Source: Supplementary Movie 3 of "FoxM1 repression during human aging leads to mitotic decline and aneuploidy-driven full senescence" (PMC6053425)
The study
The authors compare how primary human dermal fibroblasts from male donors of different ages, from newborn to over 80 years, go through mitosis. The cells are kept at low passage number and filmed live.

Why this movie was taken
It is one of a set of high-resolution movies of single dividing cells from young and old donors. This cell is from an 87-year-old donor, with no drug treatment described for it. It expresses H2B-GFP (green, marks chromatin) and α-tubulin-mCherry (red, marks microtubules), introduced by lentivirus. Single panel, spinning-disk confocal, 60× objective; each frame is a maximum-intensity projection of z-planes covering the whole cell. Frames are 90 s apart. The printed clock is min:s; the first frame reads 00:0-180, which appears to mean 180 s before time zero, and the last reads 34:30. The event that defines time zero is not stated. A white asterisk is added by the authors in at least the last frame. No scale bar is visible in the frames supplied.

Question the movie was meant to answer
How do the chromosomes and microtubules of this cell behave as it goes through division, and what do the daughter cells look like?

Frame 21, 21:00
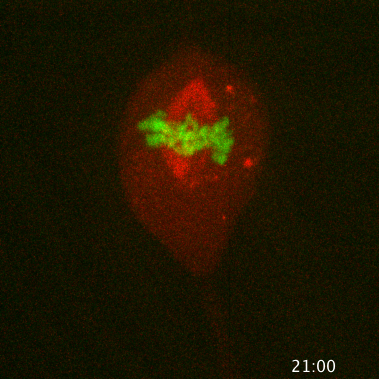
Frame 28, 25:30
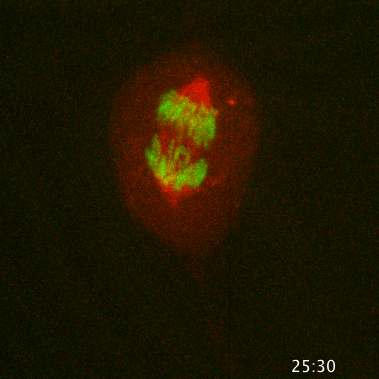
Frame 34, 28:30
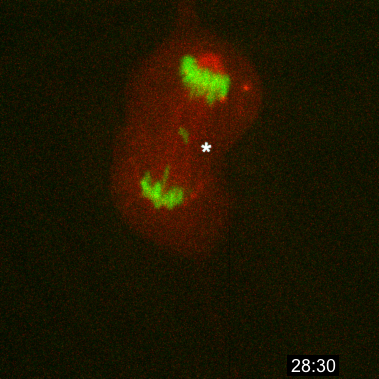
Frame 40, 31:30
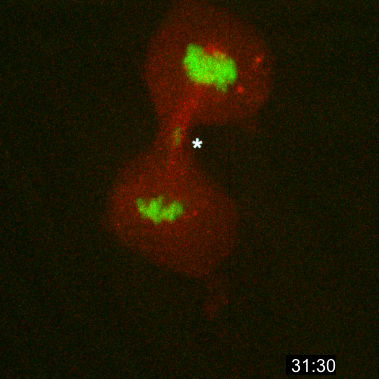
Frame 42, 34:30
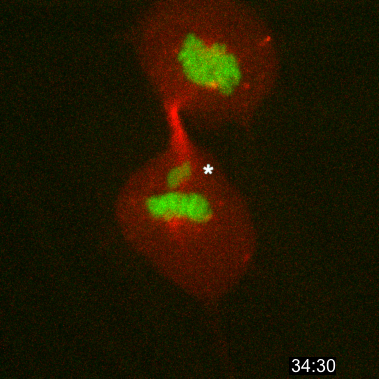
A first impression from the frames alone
The laggard leaves the neck within about 3 min, as the midzone bundle compacts and without the main sets moving apart. Seen: at 31:30 the laggard is about midway between the main sets, inside the neck. At 34:30 it lies roughly three quarters of the way toward one set, while set-to-set spacing is almost unchanged. Over the same interval the tubulin becomes a narrow, bright bridge. The laggard sits at the bridge's flared end, and the narrowest, brightest part lies on the other daughter's side of it. Inference: the place where the furrow closes relative to the laggard may decide which daughter gets it, with the compacting bundle or cytoplasmic flow clearing it from the neck. Residual kinetochore pulling on one side would look the same. If clearance is mechanical, furrow position would help decide daughter ploidy.

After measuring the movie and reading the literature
Lagging chromosome exits the closing division neck
In one dividing cell from an 87-year-old donor, a chromosome left behind in the closing neck between the two new cells moved about 4 micrometres into one of them within 3 minutes; this kind of displacement is already published, and one cell cannot show what chose the side.

What cannot be tested comes first. This is one event in one cell, sampled every 90 s in projection, without kinetochore or furrow markers. Whether the bridge compacts before the chromosome moves, whether a fibre pulls it, and whether furrow offset predicts the daughter cannot be decided here.

The movement itself is real. Frames 39 to 42 are four distinct images. From 28:30 to 31:30 the lagging chromosome sits at 0.48-0.50 of the distance between the main sets. It is at 0.64 at 33:00 and 0.79 at 34:30, while projected spacing is 150, 145 and 144 px. Meanwhile neck tubulin condenses into a bright bridge, peak 138 to 250, and the neck narrows from 32 to 21 px. By 34:30 the laggard lies in the wide part of the lower daughter, about 4 um away in 3 min.

The proposed cause is not supported. If furrow position chose the daughter, an offset should precede the move. In 3 of 3 measured frames before it, the narrowest point (0.51, 0.51, 0.49) lies within 0.03 of the laggard (0.48, 0.50, 0.50). At 31:30 the small difference has the predicted sign, but it had the opposite sign before and lies inside the flat minimum. At 33:00, a frame missing from the first reader's sheet, compaction and movement are both already under way.

Flat spacing is ordinary: in the one control quantified (Movie 1), spacing holds at 111-117 px as the bundle condenses without a laggard. In the main movie the lower set's GFP sum nearly halves and recovers, so depth or tilt is changing.

The force is unknown. Against a pull from below, no kinetochore fibre is resolved and tubulin is denser above the laggard at 31:30. For it, the laggard was nearer the lower set at 27:00 and trails a faint tail toward it at 33:00. Squeezing or pushing remains possible.

The source paper prints the start and end of this event in Fig. 2c and names the micronucleus, but the text searched does not describe the clearance. Published work does: in PtK1 cells 0 of 59 first-time laggards were trapped; they were displaced to one side of the ingressing furrow and formed micronuclei (PMC6505630). Flies clear trailing chromatids mechanically (PMC5569077). None of the five other movies opened shows a laggard in a neck. This is one clear example of known behaviour, with its cause untested.

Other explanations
(a) Furrow position relative to the laggard decides the daughter. For: at 33:00-34:30 the laggard is below the brightest bridge; at 31:30 the narrowest point is 0.01-0.03 to the upper side, the sign this rival predicts. Against: that is within the near-minimum range (0.44-0.53), and at 28:30 and 30:00 the sign is opposite (narrowest 0.51, laggard 0.48 and 0.50); at 33:00 the tube is centred on about 0.49. 1 cell cannot test prediction. About 0.07.
(b) Compacting midzone or cytoplasmic flow pushes it out. For: same 90 s step; tubulin denser above than below the laggard at 31:30 (peaks 119-123 against 100-103) and slightly at 30:00 (110-117 against 96-102). Against: weak, projected, possibly depth; order unresolved. About 0.3 as main force.
(c) Apparent motion from tilting daughters. For: lower set GFP sum changes about 2x and it moves sideways 15 px at 31:30-33:00. Against: at 34:30 the laggard lies in the wide lower cell (93 px at its position). About 0.05 as the whole explanation, likely as a contribution.
(d) Chromatin tether. For: faint tail at 33:00. Against: green in the lower gap at 28:30-31:30 is 26-28, upper gap 25-26, cytoplasm 20-22. About 0.05.
(e) Repeated or spliced frames: excluded for frames 39-42.

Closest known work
Nearest: PMC6505630 (opened, passages): in PtK1 cells 0 of 59 first-time lagging chromosomes were trapped at the furrow; they were displaced to one side of the ingressing furrow and formed micronuclei, 'as previously described'. Same: event and outcome. Differs: cell type, drug washout, no bundle or neck measurement in the passages read. Left as new here: only the timing and neck measurements of one human fibroblast.
PMC5569077 (opened, passages): Drosophila neuroblasts clear trailing chromatids from the cleavage site by myosin-driven elongation. Differs: arms joined to the set and the cell elongates; here projected spacing is flat.
PMC8629432 (opened, passages): lazy kinetochores corrected in anaphase, tug-of-war; micronuclei even when the chromosome reaches the correct daughter. Differs: kinetochore-resolved, early anaphase.
PMC5966435 (opened, passages): merotelic chromosomes held mid-spindle by balanced pull; if ultimately segregated, micronuclei.
PMC8699595 (not opened): review of chromatin in the bridge and abscission delay.

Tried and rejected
Chromatin thread to either set: none distinguishable at 28:30-31:30; the same measure rises where chromatin is visible (lower gap at 33:00 and 34:30). One-sided kinetochore fibre: none resolved. A loose cell outline (bg+12) gave unusable neck widths because of halo; redone along the set axis at thresholds 40 and 50, which agree within 0.04 for the narrowest point. Another laggard in a neck: 0 of 5 movies. Searches for furrow offset predicting the daughter: none found. Not possible here: order of move and compaction, cutting, offset against daughter in many cells.

